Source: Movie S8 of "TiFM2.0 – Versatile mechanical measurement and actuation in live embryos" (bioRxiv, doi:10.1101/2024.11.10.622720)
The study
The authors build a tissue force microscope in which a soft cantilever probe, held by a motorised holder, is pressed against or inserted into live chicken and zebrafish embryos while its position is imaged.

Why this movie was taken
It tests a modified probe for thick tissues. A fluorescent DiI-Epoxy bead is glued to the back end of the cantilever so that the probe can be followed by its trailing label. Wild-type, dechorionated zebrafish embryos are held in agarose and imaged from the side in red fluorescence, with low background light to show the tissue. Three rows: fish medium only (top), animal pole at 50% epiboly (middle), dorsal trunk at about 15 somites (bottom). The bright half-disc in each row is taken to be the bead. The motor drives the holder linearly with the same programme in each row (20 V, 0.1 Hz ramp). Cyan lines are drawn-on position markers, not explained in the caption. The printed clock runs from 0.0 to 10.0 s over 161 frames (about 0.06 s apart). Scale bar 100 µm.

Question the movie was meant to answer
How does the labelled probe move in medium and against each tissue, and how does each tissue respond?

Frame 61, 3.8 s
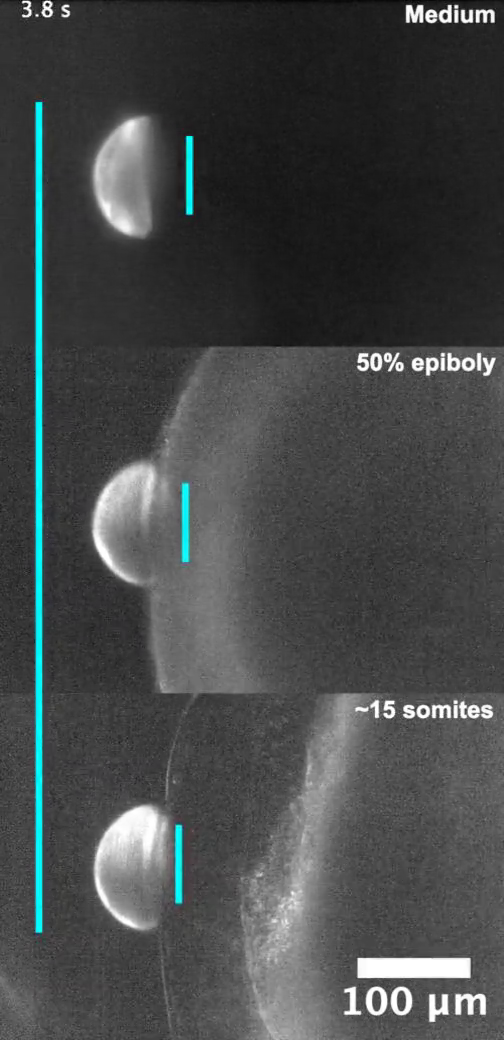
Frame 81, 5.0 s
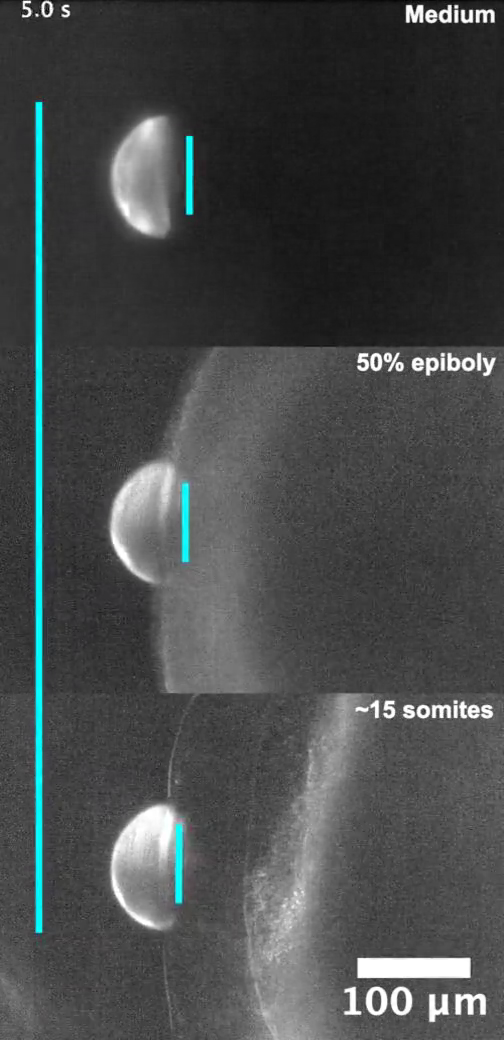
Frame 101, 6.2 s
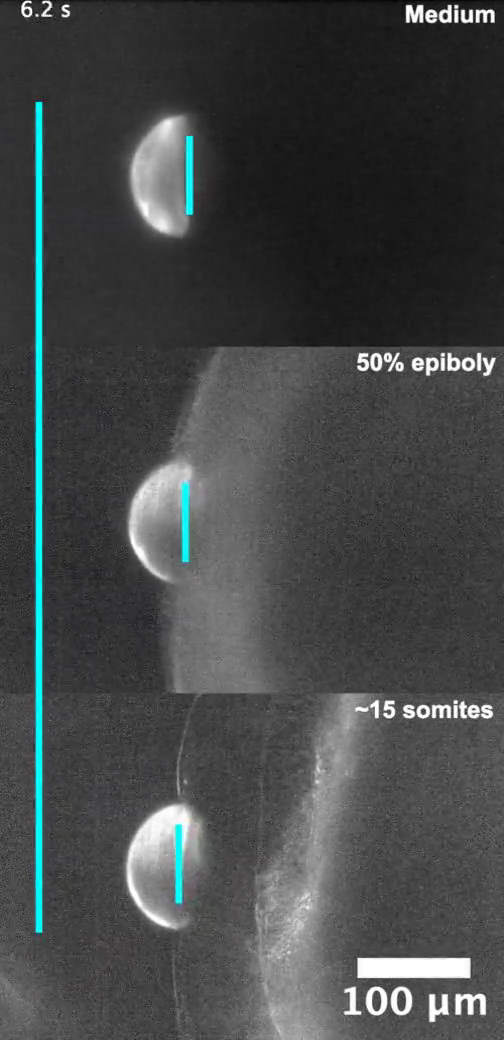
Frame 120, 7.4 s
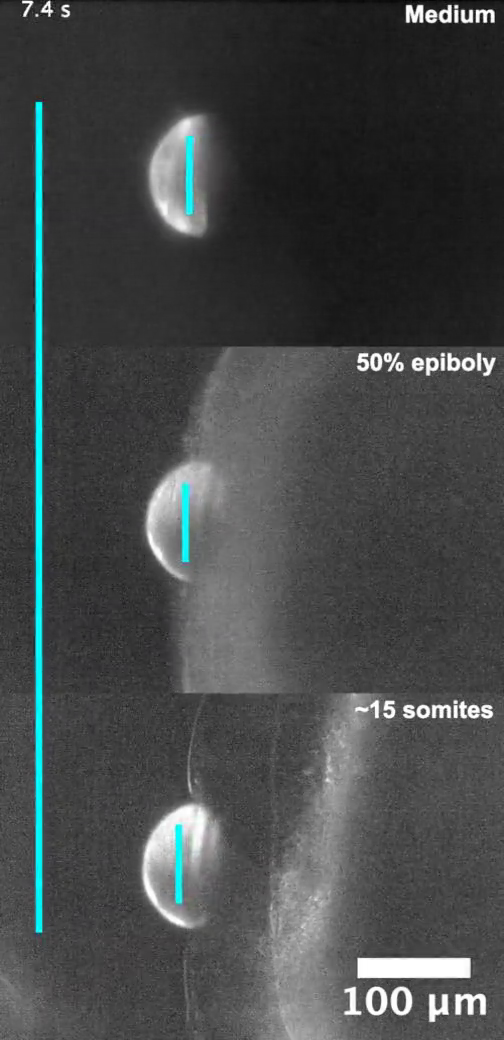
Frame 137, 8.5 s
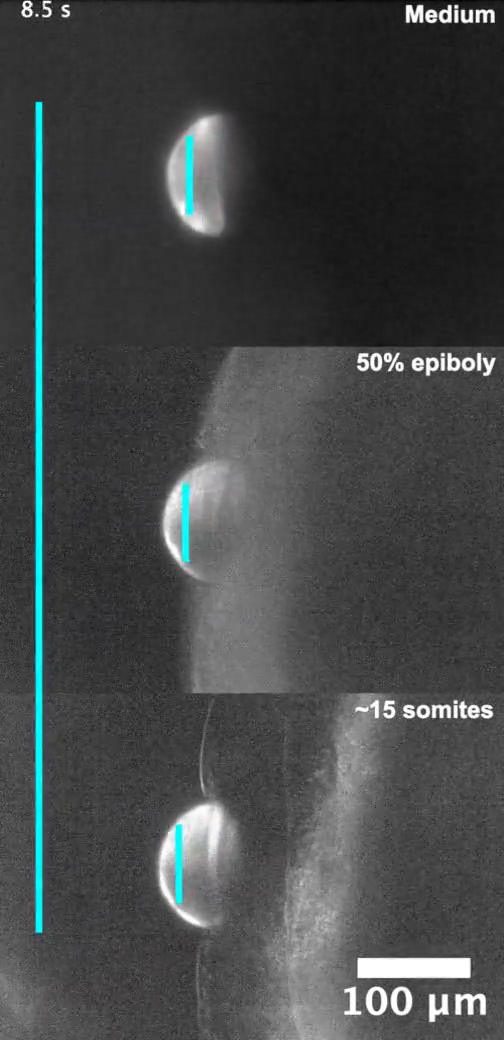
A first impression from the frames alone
Bead overtakes the blastoderm surface by a large part of the layer's thickness without a matching dent. Seen: the bead starts tens of micrometres short of the surface and ends with most of its width overlapping the cap, while the surface at its sides shows only a broad shallow dent. The inner border opposite shows no local bulge and the band is not clearly thinner. Seen: the bead's front half becomes dim and hazy as it overlaps, more than in the trunk row. Inference: either a deep narrow dent is hidden by the glow, deep cells flow sideways around the probe, the probe has entered the loosely packed cells, or the bead passes behind the cap at another depth. Smooth entry without a force jump would be notable, because the enveloping layer is a continuous epithelium.

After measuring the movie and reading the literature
Probe label sinks behind the fish blastoderm's edge
In the one early zebrafish embryo filmed, a labelled probe pushed against the cell cap passes the visible tissue edge beside it by about 30–40 µm while the layer's inner border is pushed ahead of it and resistance rises without a step, which is best read as an ordinary dent partly hidden by overlying tissue, although no depth images exist to prove it.

No z-stack or membrane label exists, so whether the surface layer stays whole cannot be tested. What follows is one epiboly embryo, one trunk embryo and one medium run.

A soft cantilever with a fluorescent bead on its back is pushed into the animal cap of a 50% epiboly zebrafish embryo. The first reader saw the bead overtake the surface without a matching dent and asked whether the probe might have entered the tissue.

The overtaking is real in this embryo. Overlap begins at about frames 41-46. Over the next twenty frames the bead advances 15 µm and the surface beside it about 3 µm. At the end the bead's front face lies about 29-41 µm beyond the neighbouring surface, a third to a half of the ~86 µm band (arithmetic). The overlapped front of the bead loses three quarters of its fine contrast; the trunk bead does not.

The claim that the inner border shows no local response fails. Its displacement behind the probe exceeds the mean of the flanks by an amount growing from 0 at frame 61 to 14.5 µm at frame 161; synthetic bead glow accounts for at most 1.8-3.6 µm. On-axis thinning of 12-27 µm is inferred. Much of the rest is push-back or rotation of the whole cap, which could not be subtracted.

The trunk row is the useful control. A thin line in clear space is visibly pushed in, yet the bead still passes it by about 24 µm, after a lag of about 17 µm. Overtaking is thus not special to the blastoderm. The likely cause, inferred, is that the vertical probe is viewed from below in widefield, so parts of the curved surface above or below the tip project over the dent.

Some measurements do not help this reading. The first 15 µm of overlap brings almost no response. The surface edge blurs near the bead, but a distant cap row and the trunk edge blur too, so blur was dropped as evidence.

Entry through the enveloping layer has little support. The lag behind medium reaches about 4 µm, with no release above 0.6 µm, where an injected 1 µm release is recovered, and the flanks do not spring back. A gentler break is not excluded. Sideways flow of deep cells is possible but no cell is resolved.

The paper says the front is obscured by tissue after contact, shows the overlap in Fig. 8C, and concludes the blastoderm is softer than the dorsal trunk. It was not found to measure the borders or test the surface layer. The blastoderm is already modelled as a viscous fluid under tension on a less viscous yolk (PMC5364273). The result is ordinary.

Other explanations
A. Tip at a different depth from the cap's widest section, making early overlap optical (contributor 0.5; sole cause 0.1). For: 15 µm of overlap before response; widefield imaging. Against as sole cause: both borders later move 45-70 µm and the probe lags.
B. Enveloping layer pierced, probe among deep cells (0.06). For: dent floor unseen; small lag. Against: no release step (limit ~1 µm), no flank recoil, inner border pushed ahead. A gentle break remains possible.
C. Deep cells flow sideways round the probe (contributor 0.15). For: inferred on-axis thinning with unthinned flanks. Against: no cell resolved; elastic squeezing looks the same.
D. Bead slides beside or behind the embryo without loading it (0.05). Against: embryo displaced, lag exceeds medium, local inner-border excess.
E. Haze is bead defocus by cantilever bending (0.05). Against: the rear stays sharp; the trunk probe lags more yet its front keeps contrast.
F. Whole-embryo shift or rotation in the well explains much of the border motion (present, size unknown). Against as sole cause: a straight-line displacement profile fits poorly. The far side of the embryo is out of frame, so the shift cannot be subtracted.

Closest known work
Nearest: the source preprint 10.1101/2024.11.10.622720 (opened): same overlap and obscured front, treated as soft-tissue deformation. Left over: only the border measurements here (14.5 µm local inner-border excess, no release step), from one embryo.
PMC5364273 (opened, passages): blastoderm treated as a fluid of ~10^3 Pa s under surface tension over a much less viscous yolk (~40 Pa s); embryos and explants compressed. Same tissue; no local probe, earlier stage (doming).
PMC6479902 (opened, passages): piezo-driven soft cantilevers squeeze dechorionated zebrafish embryos, stiffness read from cantilever bending in images. Same principle; whole-embryo squeezing from segmentation.
PMC13139408 (not opened, abstract opening only): model of enveloping-layer deformation under external force.
Searches 13-16, 19 and 20 returned no paper on a local probe denting or entering the 50% epiboly cap.

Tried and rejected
Maximum-gradient location of the inner border failed behind the bright bead; half-height and fixed threshold used, then checked with added synthetic glow. Edge blur near the bead was first taken as support for a hidden rim and is withdrawn: the trunk edge and a distant cap row blur too. Contrast ratios could be diluted by tissue light, so absolute contrast was also taken. Frames 1-10 change more from frame to frame and the embryo drifts 8-11 µm toward the probe before frame 45, so the reference is frames 34-44. Cyan markers were interpolated out before tracking. Two trailing-edge estimates give final epiboly lags of 4.1 and 3.6 µm; lag onset is too near the scatter to date. The step test found none and recovered injected +1, +2 and +3 µm releases. Rigid shift of the embryo could not be measured.

